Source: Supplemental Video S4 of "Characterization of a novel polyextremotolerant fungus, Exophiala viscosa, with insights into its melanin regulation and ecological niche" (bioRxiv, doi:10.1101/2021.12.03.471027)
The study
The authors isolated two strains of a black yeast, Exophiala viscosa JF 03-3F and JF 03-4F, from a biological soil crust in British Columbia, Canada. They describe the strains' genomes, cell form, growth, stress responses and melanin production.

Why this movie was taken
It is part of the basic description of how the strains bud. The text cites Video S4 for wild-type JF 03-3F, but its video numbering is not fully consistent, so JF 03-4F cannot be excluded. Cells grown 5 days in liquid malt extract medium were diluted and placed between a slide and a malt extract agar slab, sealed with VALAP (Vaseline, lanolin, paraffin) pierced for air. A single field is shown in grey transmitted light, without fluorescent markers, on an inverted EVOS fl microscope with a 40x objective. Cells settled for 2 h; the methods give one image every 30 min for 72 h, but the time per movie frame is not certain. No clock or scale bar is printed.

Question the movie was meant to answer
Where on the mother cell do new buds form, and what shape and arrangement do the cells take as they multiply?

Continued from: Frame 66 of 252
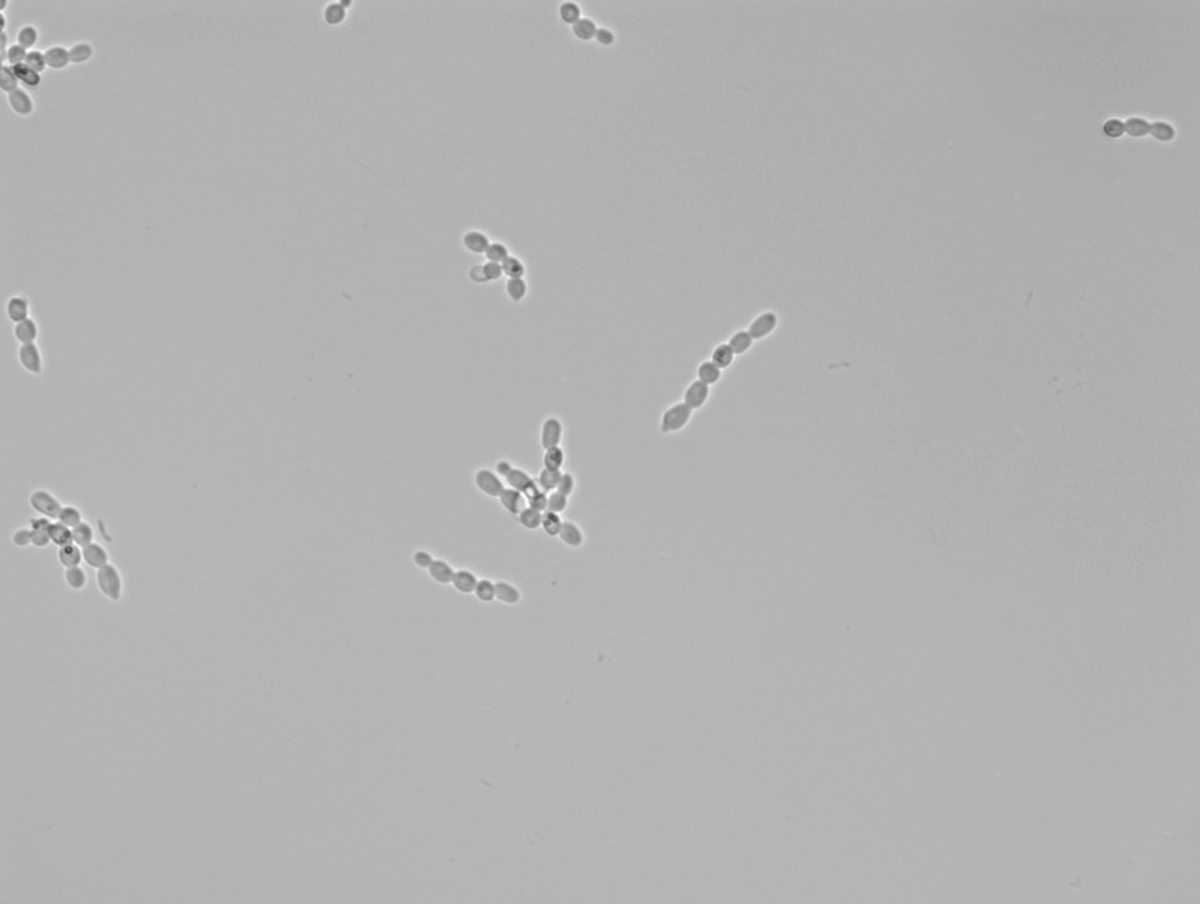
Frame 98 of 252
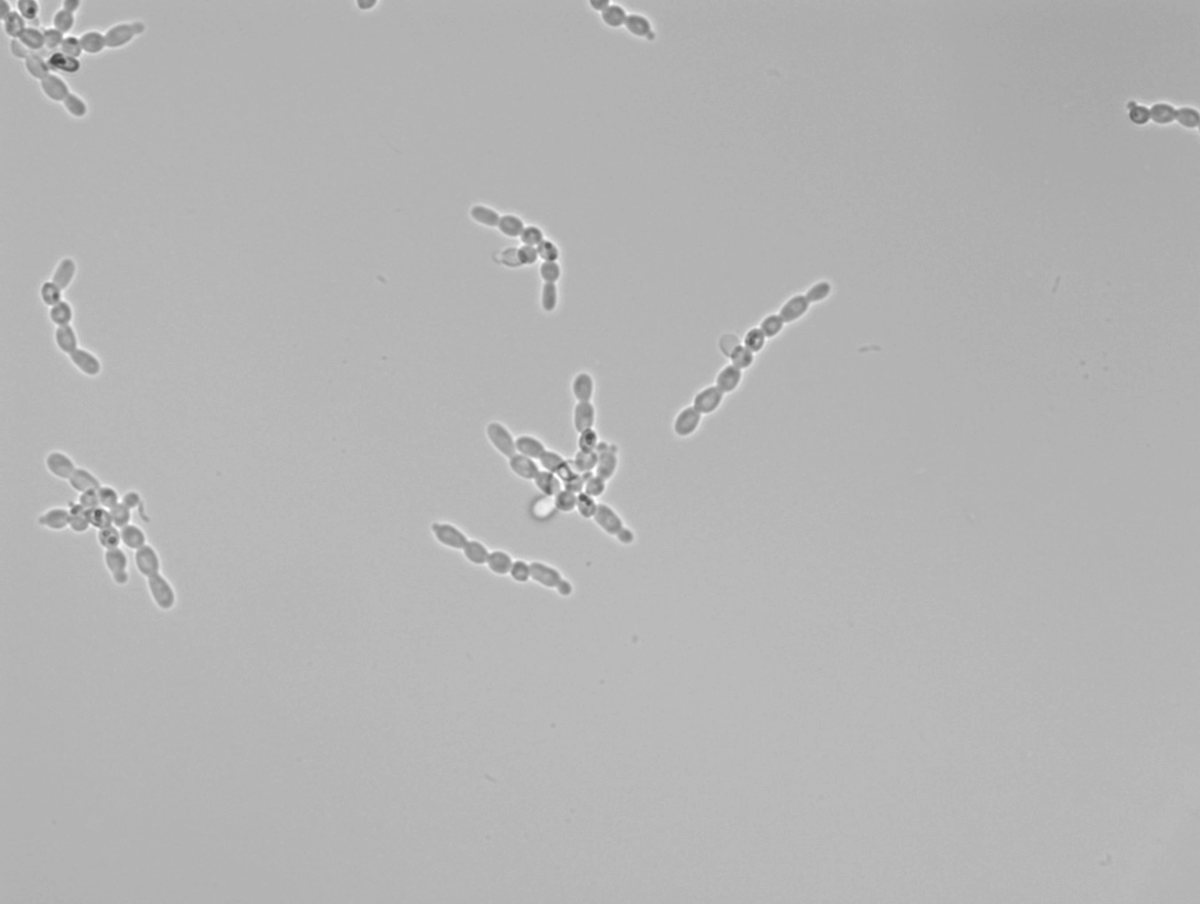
An inner cell of the long chain has now budded, so having two occupied poles does not block budding as I suggested earlier. The round cell beside its inclusion-bearing neighbour pushes out a bud around frame 74–79, at its shoulder next to the junction, making this chain's first side branch. Polarity machinery probably reused a polar region and shifted the site past the existing neck. The bud looks pale because it lies out of focus; a similar bright body growing beneath the central cluster from about frame 70 is probably another out-of-plane daughter.

Free ends keep extending too. The long chain's lower tip becomes a knob and then a full cell, while its upper daughter buds only around frame 83. That lag exceeds their difference in birth time, so cycle length varies. The central trio's out-of-focus daughter also buds from its far end around frame 91–96.

In the lower chain, the followed daughter's bud is now full-sized and raises its own distal tip, roughly 40 frames after its mother did. The right-hand chain's inclusion-bearing cell also buds on its free side, somewhat off the chain axis. No daughter visibly detaches.

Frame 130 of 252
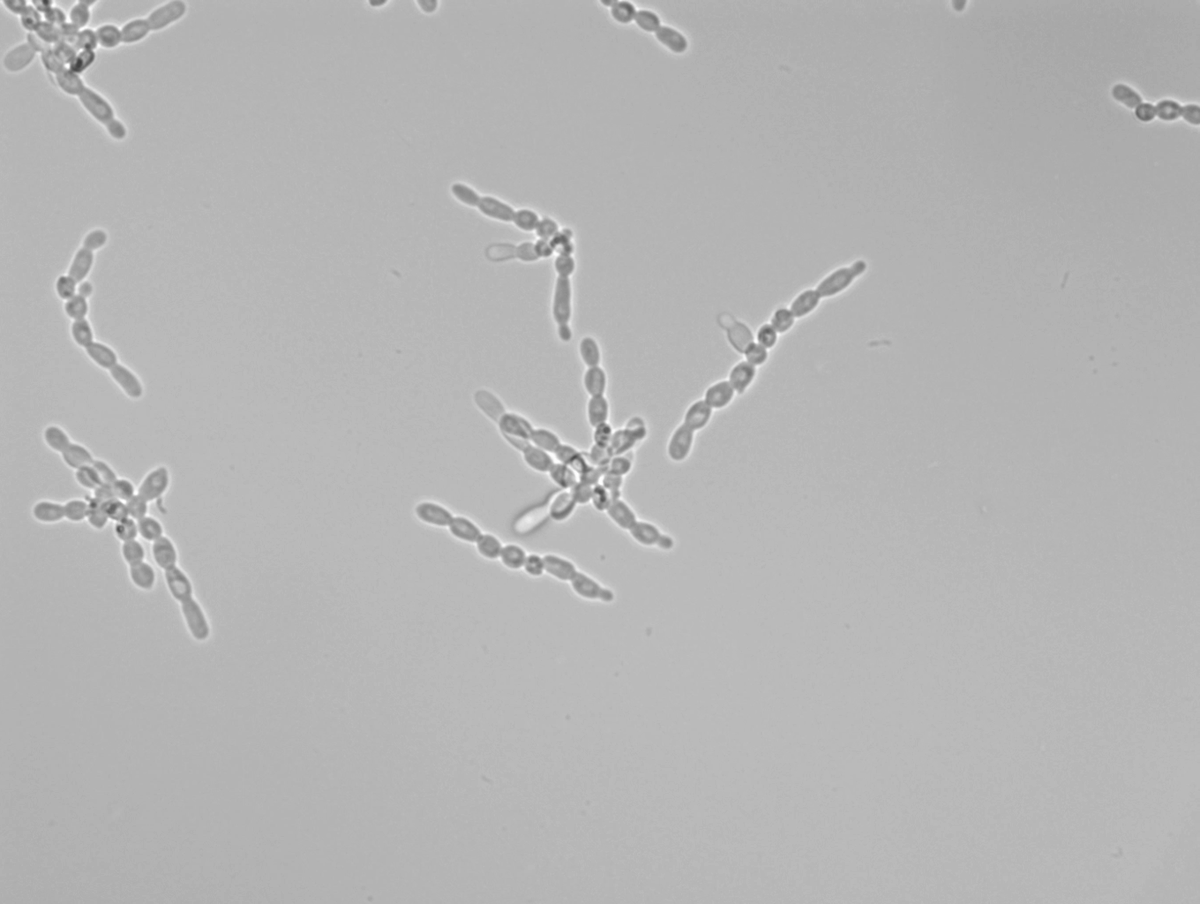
Inner cells now add side branches while outer daughters keep extending the chains, turning simple files into branched clusters. The long chain's side daughter, smooth until late, has a necked bud at its free end, about 45 frames after its own emergence. Side daughters therefore follow the same distal-pole rule and roughly the same cycle as end cells: this chain's lower end cell raises a tip about 40 frames after its own.

Small side buds also appear late beside junctions in the curved left-hand chain and, less clearly, on a corner cell of the upper-central cluster and another inner cell of the long chain. Polarity machinery probably reuses old poles, shifting the site past the occupied neck.

The central cluster's out-of-plane body buds distally around frame 109, confirming it as a daughter cell. Many newer end cells are longer than the round inner cells, so axial growth may be lasting longer, yet constricted necks still mark budding rather than hyphae. No daughter visibly detaches.

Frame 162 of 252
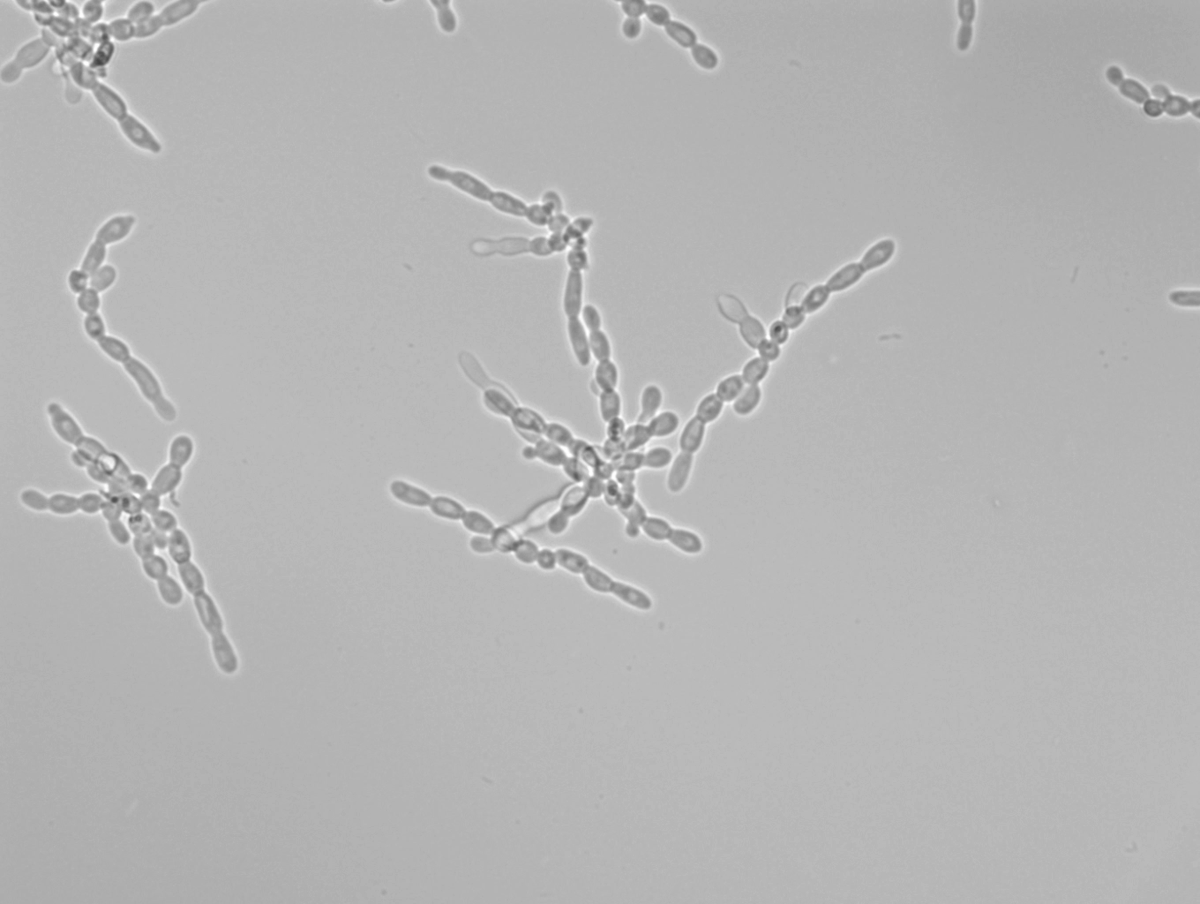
Inner cells are turning their side buds into lateral branches, so the chains are becoming small trees. The faint buds suspected on the long chain, the curved left-hand chain and the upper-central cluster are confirmed, having grown into rounded or ovoid daughters. Another inner cell of the long chain buds out of plane around frame 134. These cells keep budding after their chain neighbours formed, often from the shoulder beside an occupied neck, probably because polarity cues persist around old bud sites.

Tip growth continues. The long chain's lower end cell has a knob by frame 143 that is close to full-sized by now, while the lower chain's left end buds around frame 135 and its new daughter elongates. The central cluster's bright out-of-plane branch reaches and overlaps this chain around frame 147–151. A side bud there had already emerged around frame 139, so contact did not trigger it. Neighbouring branches slide past one another without visible fusion or avoidance. Necks remain constricted, and no daughter visibly detaches.

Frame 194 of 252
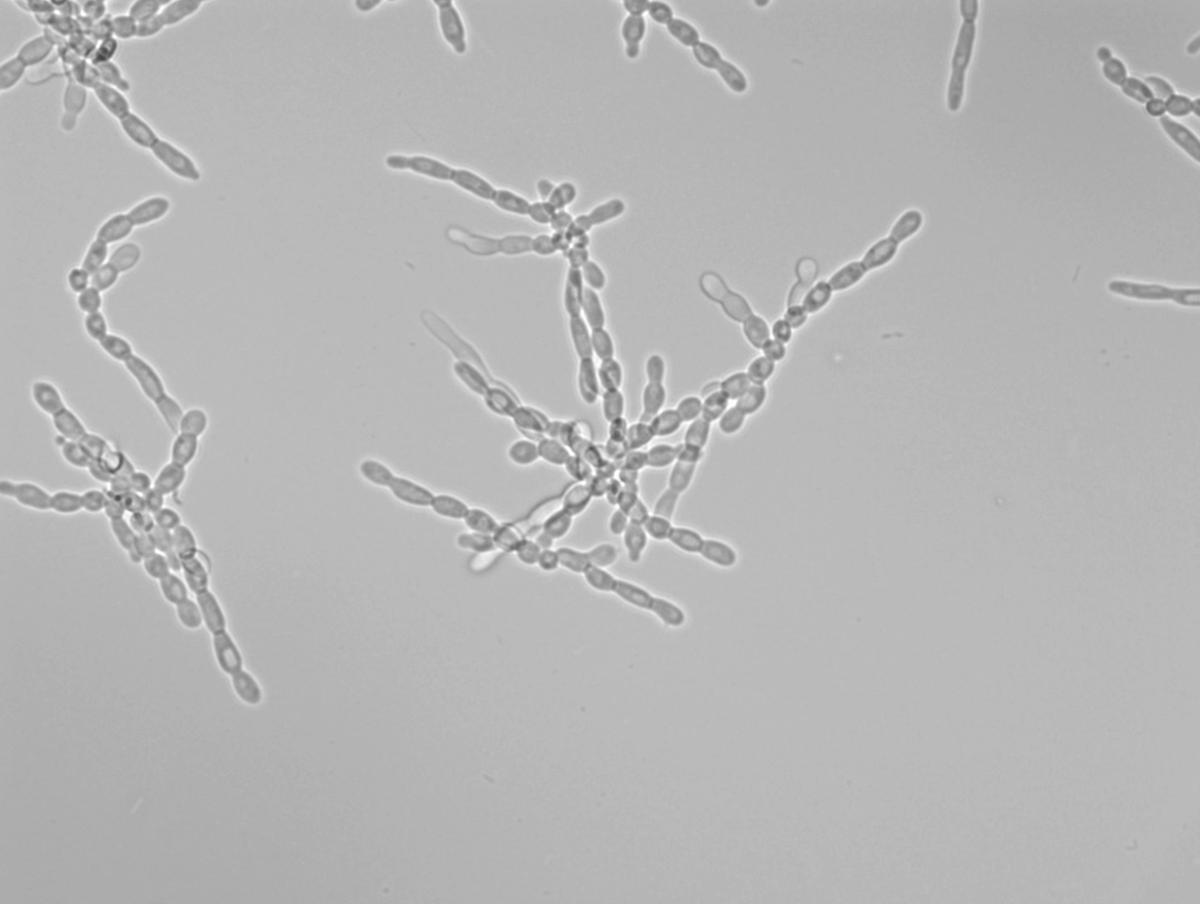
The clusters are filling in from both ends of the age range: older inner cells start new side branches while the youngest cells extend the tips. In the lower chain, an inner cell raises a small point at the shoulder beside its junction around frame 173. It is a knob by about frame 177–181 and then enlarges steadily into a daughter larger than its neck by the end, so side buds follow the same point, knob, fill sequence as tip buds. In the upper-central cluster, a round inner cell likewise makes a side daughter.

The long chain's lower end cell buds again around frame 177, about 35 frames after its own bud appeared. The out-of-plane side daughter that emerged around frame 134 buds from its far end around frame 173–177, about 40 frames on, so side and end daughters keep similar cycles.

The long chain's new lower tip now crosses the central cluster, without visible fusion. The curved left-hand chain's end lengthens little in view after meeting the lower-left cluster around frame 168–173; its tip had already gone pale, so it is probably growing out of the focal plane, though contact may also slow it. Several end cells are long but still necked, resembling pseudohyphae. No daughter visibly detaches.

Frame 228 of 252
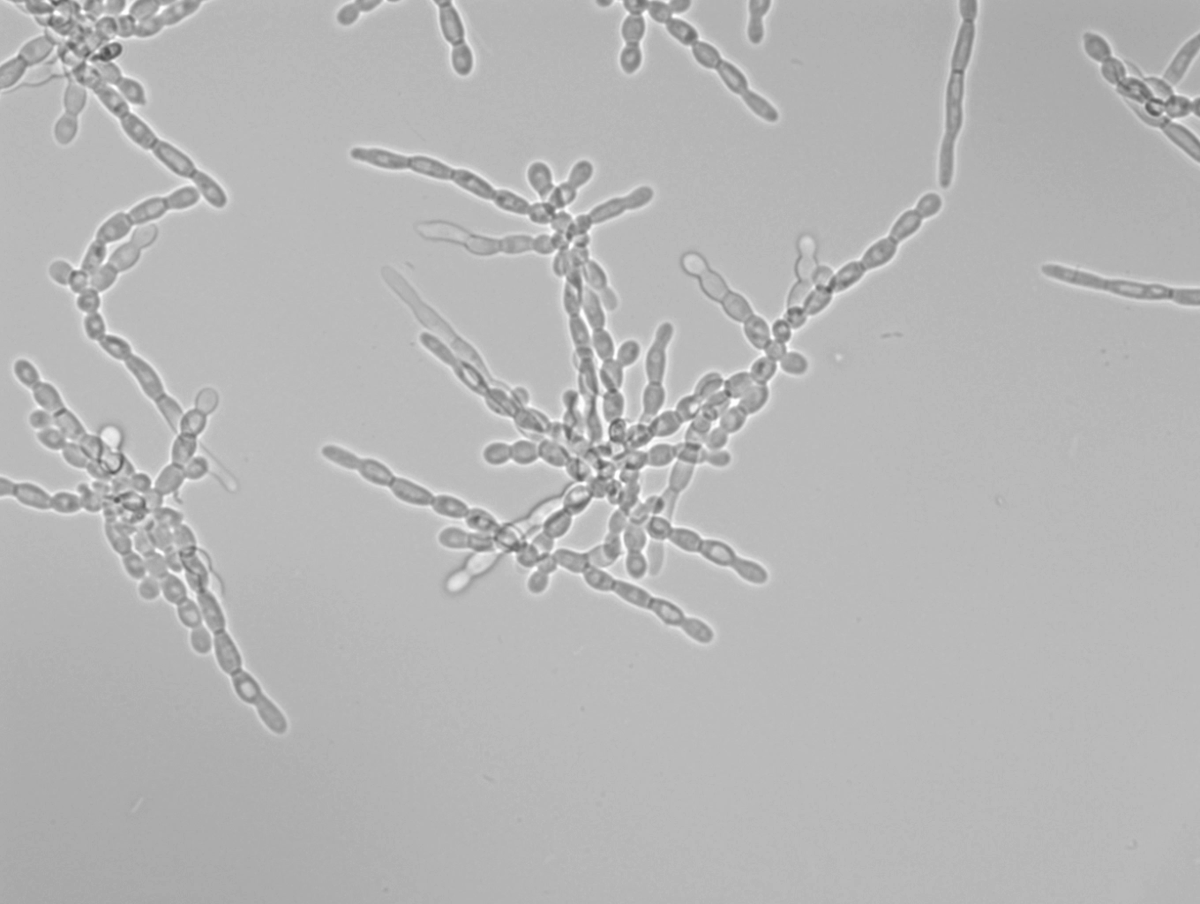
Both growth programmes continue: end cells lengthen the chains while old inner cells keep opening side sites, so the colonies thicken near their centres and spread at their edges. In the lower chain, the left end cell sharpens around frame 211, has a knob by 216 and then fills an elongated daughter. The long chain's upper end buds around frame 203, and that daughter stays nearly round.

An inner cell of the long chain and one on the central cluster's ascending branch raise small points around frame 203 that are rounded daughters by now. The curved chain's corner cell and the lower-left cluster bud sideways too, again mostly beside occupied necks, so old poles probably remain competent for polarity many cycles later.

From about frame 198, a pale thread lengthens beyond the branch where the curved chain's end went out of view, along the same line. It is probably that end growing on out of plane, which weakens my contact-slowing idea, but its origin is hidden. The upper-left colony's tip has reached the curved chain's upper end without visible fusion. Edge cells are long but still joined end to end, and no daughter visibly detaches.

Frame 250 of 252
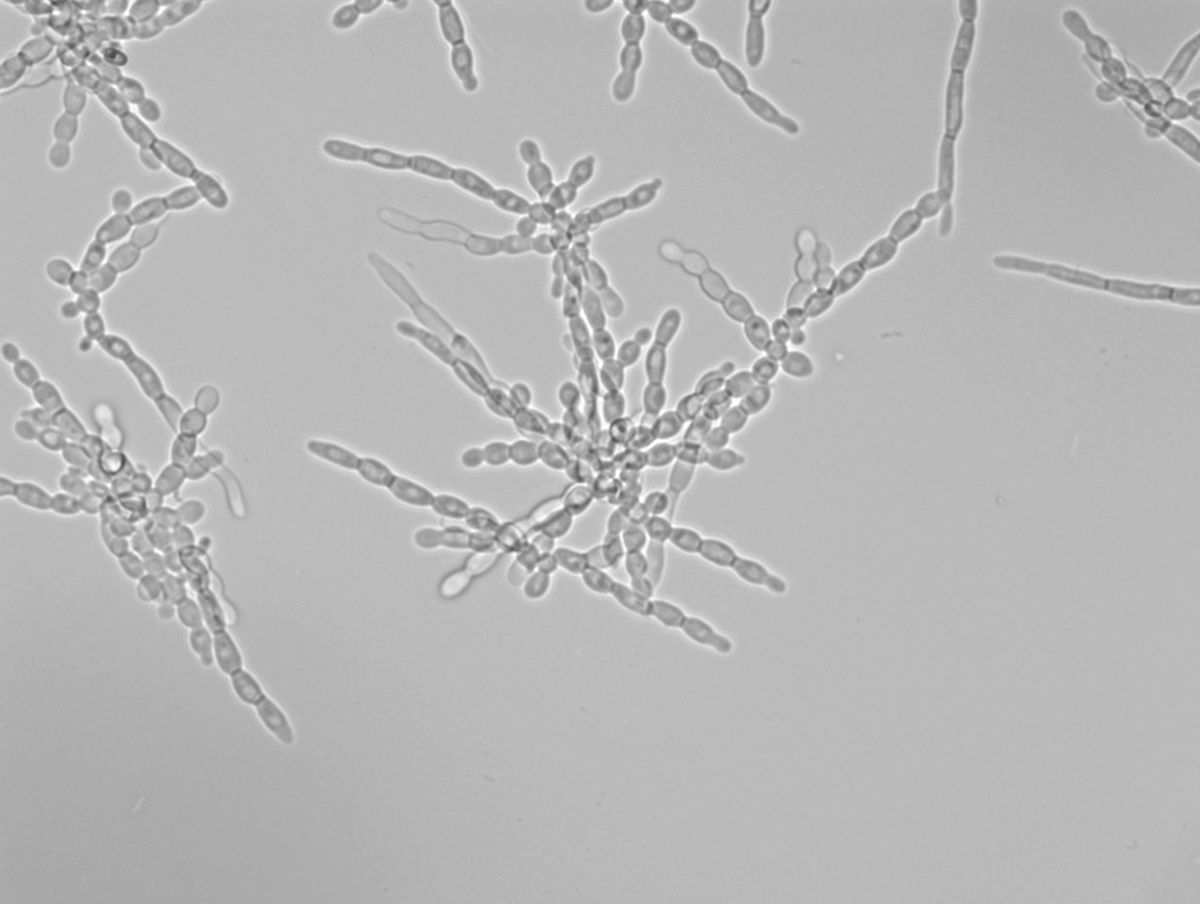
The colonies keep branching by the same rule: side daughters become tip-budding mothers while old inner cells open new sites. On the central cluster's ascending branch, the side daughter that emerged around frame 203 sharpens at its free end around frame 241 and carries a knob by now, again about a 40-frame cycle. A top daughter of the upper-central cluster points at frame 233 and has a knob by 237, and both lower-right branches of the colony gain end knobs.

New round side buds sit by junctions in that cluster and on the curved left-hand chain, so old poles probably stay competent.

The chain descending from the upper edge reaches the long chain's upper end around frame 233, yet its tip then buds past it around frame 241. Contact neither stops polarised growth nor causes visible fusion. The pale thread has become a longer, wider, round-ended outgrowth, supporting out-of-plane cell growth.

Most files stay necked, round inside and elongated at their edges. The file entering from the right differs: its cells are about four times as long as wide, with shallow constrictions and dark cross-walls, a pseudohypha-like form. No daughter visibly detaches.

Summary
*Exophiala viscosa* grows here by polar budding without visible cell release. A cell forms a pointed tip, probably where polarity proteins focus secretion. The tip becomes a round bud behind a narrow neck, usually by the next exposure, then an ovoid cell that usually buds at its own far pole. At frame 1 the field holds single cells, pairs, trios, a chain of four and small clusters. Between frames 13 and 61, buds appear mostly at free ends, so files lengthen. Two daughters followed from emergence show their own tips at frames 49 and 53 and knobs at 53 and 57. Later followed cycles take roughly 35–50 frames. From about frame 74–79, inner cells of the long chain also bud at shoulders beside occupied necks, and these side daughters then bud at their own tips. By frame 250 the founders have become overlapping, branched colonies with round or ovoid inner cells and elongated edge cells. The file holds 59 separate exposures, each shown for four or five frames, so short still stretches are not growth pauses. If exposures are 30 minutes apart as stated, the record spans about 29 h and a daughter takes about 4–6 h to bud.

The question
The movie answers this clearly for most first buds, and partly for later ones. New buds form at the poles, usually the pole opposite the junction with the mother (frames 31, 49–53 and 53–57); the lone cell also buds at one end of its long axis (57–61). Presumed founders use both poles (26, 39), and inner cells later bud beside existing necks (74–98, 173–194, 203–250). Cells start as round buds, become ovoid, and are often elongated at colony edges. They stay joined in files that become branched clusters; no daughter visibly detached. Parentage in the starting groups is inferred, crowding hides many late sites, and without a wall or septin stain the movie cannot show whether side buds arise at old bud scars.

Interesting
1. Later edge cells are longer than inner cells, and by frame 250 the file at the right edge has cells about four times as long as wide, shallow constrictions and dark cross-walls. *E. viscosa* is described as having both yeast and pseudohyphal forms (PMC12507995), so this could be a shift toward pseudohyphae, perhaps from nutrient or oxygen limitation. The elongation is clear; its cause is a guess. Test it with wall and septum staining under controlled nutrients and oxygen.

2. The lone cell enlarged by about 60% over frames 1–53 before it budded, and new daughters likewise grow to full size, with smooth free ends, before a tip appears. First budding may wait for a critical size, as in baker's yeast. The growth before budding is clear; a size threshold is a guess. Measure volume at bud emergence across many cells, with more frequent imaging and a septin or nuclear marker.

3. The long chain's inner cells stayed unbudded until about frame 74–79 while its end cells cycled, then several budded along the chain. Occupied poles may delay budding without preventing it, or older cells may recover slowly from the five-day culture. The delay is clear in this chain, its cause uncertain. Compare cells freed by micromanipulation with attached cells, using founders from young and old cultures.

